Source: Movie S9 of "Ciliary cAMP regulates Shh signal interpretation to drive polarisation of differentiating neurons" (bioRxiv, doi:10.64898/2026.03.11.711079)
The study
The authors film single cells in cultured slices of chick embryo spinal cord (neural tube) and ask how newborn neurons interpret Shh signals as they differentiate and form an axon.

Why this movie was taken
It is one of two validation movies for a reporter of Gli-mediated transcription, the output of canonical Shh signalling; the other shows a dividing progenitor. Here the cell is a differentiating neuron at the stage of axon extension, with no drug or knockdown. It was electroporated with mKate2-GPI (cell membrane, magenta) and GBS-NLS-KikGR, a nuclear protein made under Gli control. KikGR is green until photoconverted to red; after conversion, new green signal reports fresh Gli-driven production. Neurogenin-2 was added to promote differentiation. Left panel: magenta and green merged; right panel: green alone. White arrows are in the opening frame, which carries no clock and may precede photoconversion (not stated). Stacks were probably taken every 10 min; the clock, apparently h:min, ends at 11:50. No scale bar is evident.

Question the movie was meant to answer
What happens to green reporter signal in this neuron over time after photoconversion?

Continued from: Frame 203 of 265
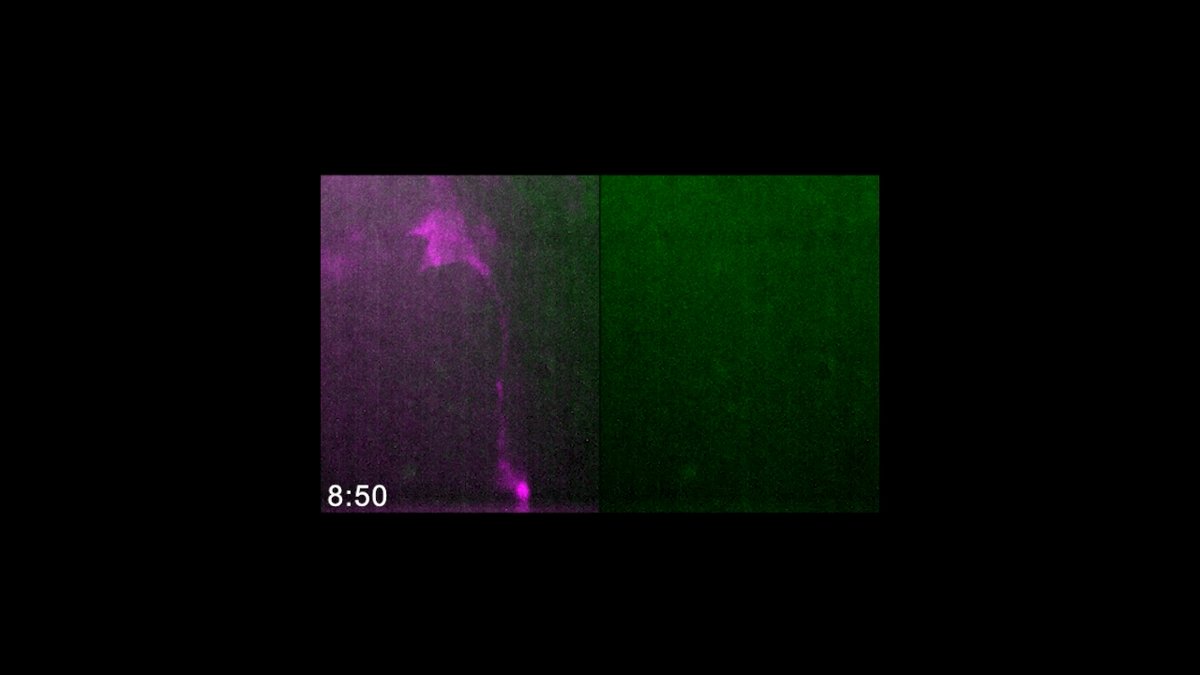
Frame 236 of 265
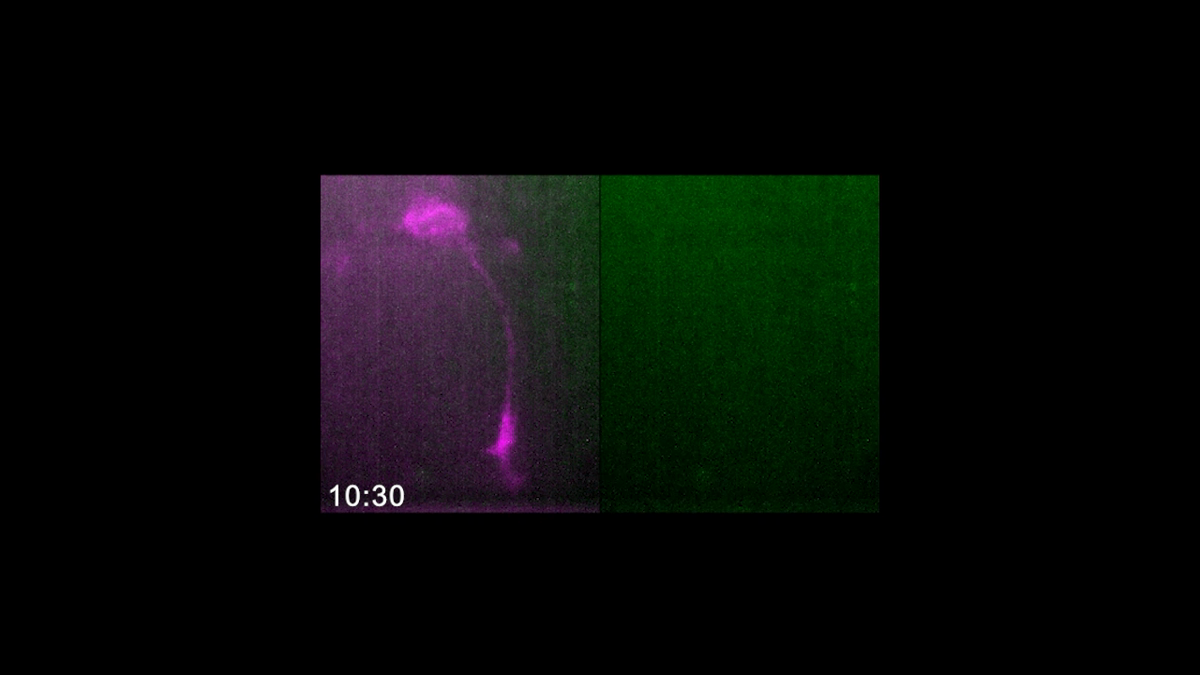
The neuron still makes no detectable new KikGR in its nucleus by 10:30. With over ten hours on the clock, sustained strong Gli-driven production is unlikely. The few faint reporter-channel specks lie outside this cell body, and without a clearly positive cell in view, very weak output could be missed.

The axon redistributes its membrane again. The club at the tip loses its dominance by 9:20 as swellings appear along the mid-shaft. These hold roughly their positions through 10:10; by 10:30 a single spindle with a short side process sits behind a faint, splayed tip. Membrane or organelles may have moved back from the tip and then gathered distally, but local swelling, compression or a focal shift could look similar.

The cell body stays angular and lobed until 10:10, then becomes a compact oval by 10:30, probably as cortical tension changes. Its thin axon remains continuous. Body and tip both shift in the same direction, and the tip no longer reaches the field edge. A tissue speck near the tip keeps its level, so uniform drift is not enough; the tip may have pulled back slightly, or its faint end may have left focus.

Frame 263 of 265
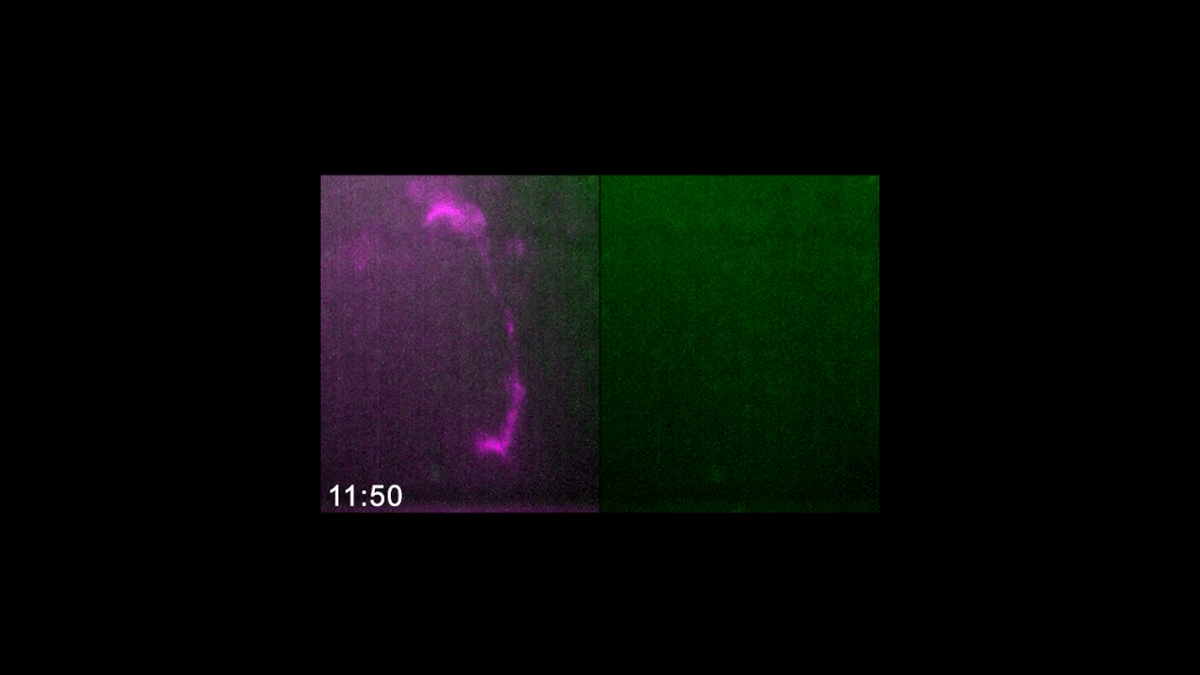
The neuron reaches the end of the recording with no detectable new KikGR in its nucleus. Nearly twelve hours after apparent photoconversion, this argues that Gli-driven transcription is low or off during axon extension, although its earlier nuclear signal shows that this cell or its parent had used the reporter. Very weak output remains possible, and so does Shh signalling that does not act through Gli, which this reporter cannot detect.

The neuron is still remodelling. Its growth cone straightens into a slender tip by 11:00, becomes compact and irregular at 11:30, then bends sharply sideways into a foot by 11:50. The bend shortens its forward reach without clear loss of axon length, so it may be a local turn or adhesion-dependent folding rather than retraction.

The cell body sends out a thin process at 10:50 to 11:00 and a shorter one at 11:20 to 11:30, but keeps neither, probably through unstable actin protrusion. The proximal axon fades, then is clear again, so it remains attached.

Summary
In canonical signalling, known from other work, Shh frees Smoothened from Patched and favours Gli activators. Here these drive nuclear KikGR, and photoconversion hides the old pool so that new protein can be seen. The neuron begins with unconverted nuclear KikGR, showing past Gli-driven output in it or its parent. That signal dims over five images without a clock, disappears abruptly at 0:00, fitting photoconversion, and does not visibly return by 11:50. At the same step the cell body fills in the mKate2 channel, probably with converted KikGR.

The cell otherwise remains active. Its growth cone branches, contracts and re-extends, while mKate2-GPI swellings form along the axon and lie mainly distally from 5:10 to 9:00. The cell body repeatedly extends and withdraws processes. The axon lengthens in phases: the distance from body to tip grows by about 13% from 0:50 to 2:30, barely changes until about 5:00, then rises to roughly 40% above its 0:50 value by 10:30, mostly as the body moves away from the tip. By 11:50 the growth cone has bent sideways. Actin protrusion, microtubules and cortical tension probably drive these changes, but none was labelled.

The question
Unconverted KikGR does not detectably reappear in this neuron after photoconversion. The nucleus is positive in frame 1, at background at 0:00 (frame 26), and still at background at 0:50, 3:50, 7:10 and 11:50 (frames 43, 103, 170 and 263). The first hours say little: in the companion progenitor movie new reporter is first visible at about 4:00 to 4:20 in one daughter cell, and in a SAG-treated neuron at about 2:50. Those cells show that the reporter can recover within the time filmed here, so almost eight further hours at background make maturation delay unlikely and favour low or absent Gli-driven transcription. This agrees with earlier chick work, in which a Gli reporter was lost at apical abscission and not re-established during apical process retraction, but returned in the progeny of dividing progenitors (PMC7252506). Limits remain. No sure reporter-positive cell stays in this field, weak output could be missed, and one neuron receiving Neurogenin-2 cannot establish a general rule. The reporter also cannot show whether Gli-independent Shh signalling is active.

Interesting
1. The axon may lengthen partly by being towed, as the cell body moves away from a tip that advances little after 2:30. Between 6:00 and 7:20 a speck beside the body moves with it, while one near the tip moves much less, so stretching of the tissue is at least as likely as active movement of the cell body. Confidence is high that body and tip separate, low for the cause. Three-dimensional tracking against many tissue landmarks, with local myosin inhibition, would test it.

2. Membrane swellings shift from mid-shaft to the distal axon between 4:00 and 5:10, stay there for hours, then reappear along the mid-shaft by 9:20. They could be travelling membrane or organelle packets, or local changes in calibre. Confidence is high for redistribution but low for transport. Faster imaging with organelle and microtubule markers, plus photoactivated membrane label, would distinguish these.

3. The cell body extends a process opposite the axon by 3:50, with similar extensions later. These may probe or anchor to neighbours, or one may be a remnant of progenitor attachment. Confidence is low for either role. Actin, adhesion and apical markers, followed by laser cutting, could separate them.

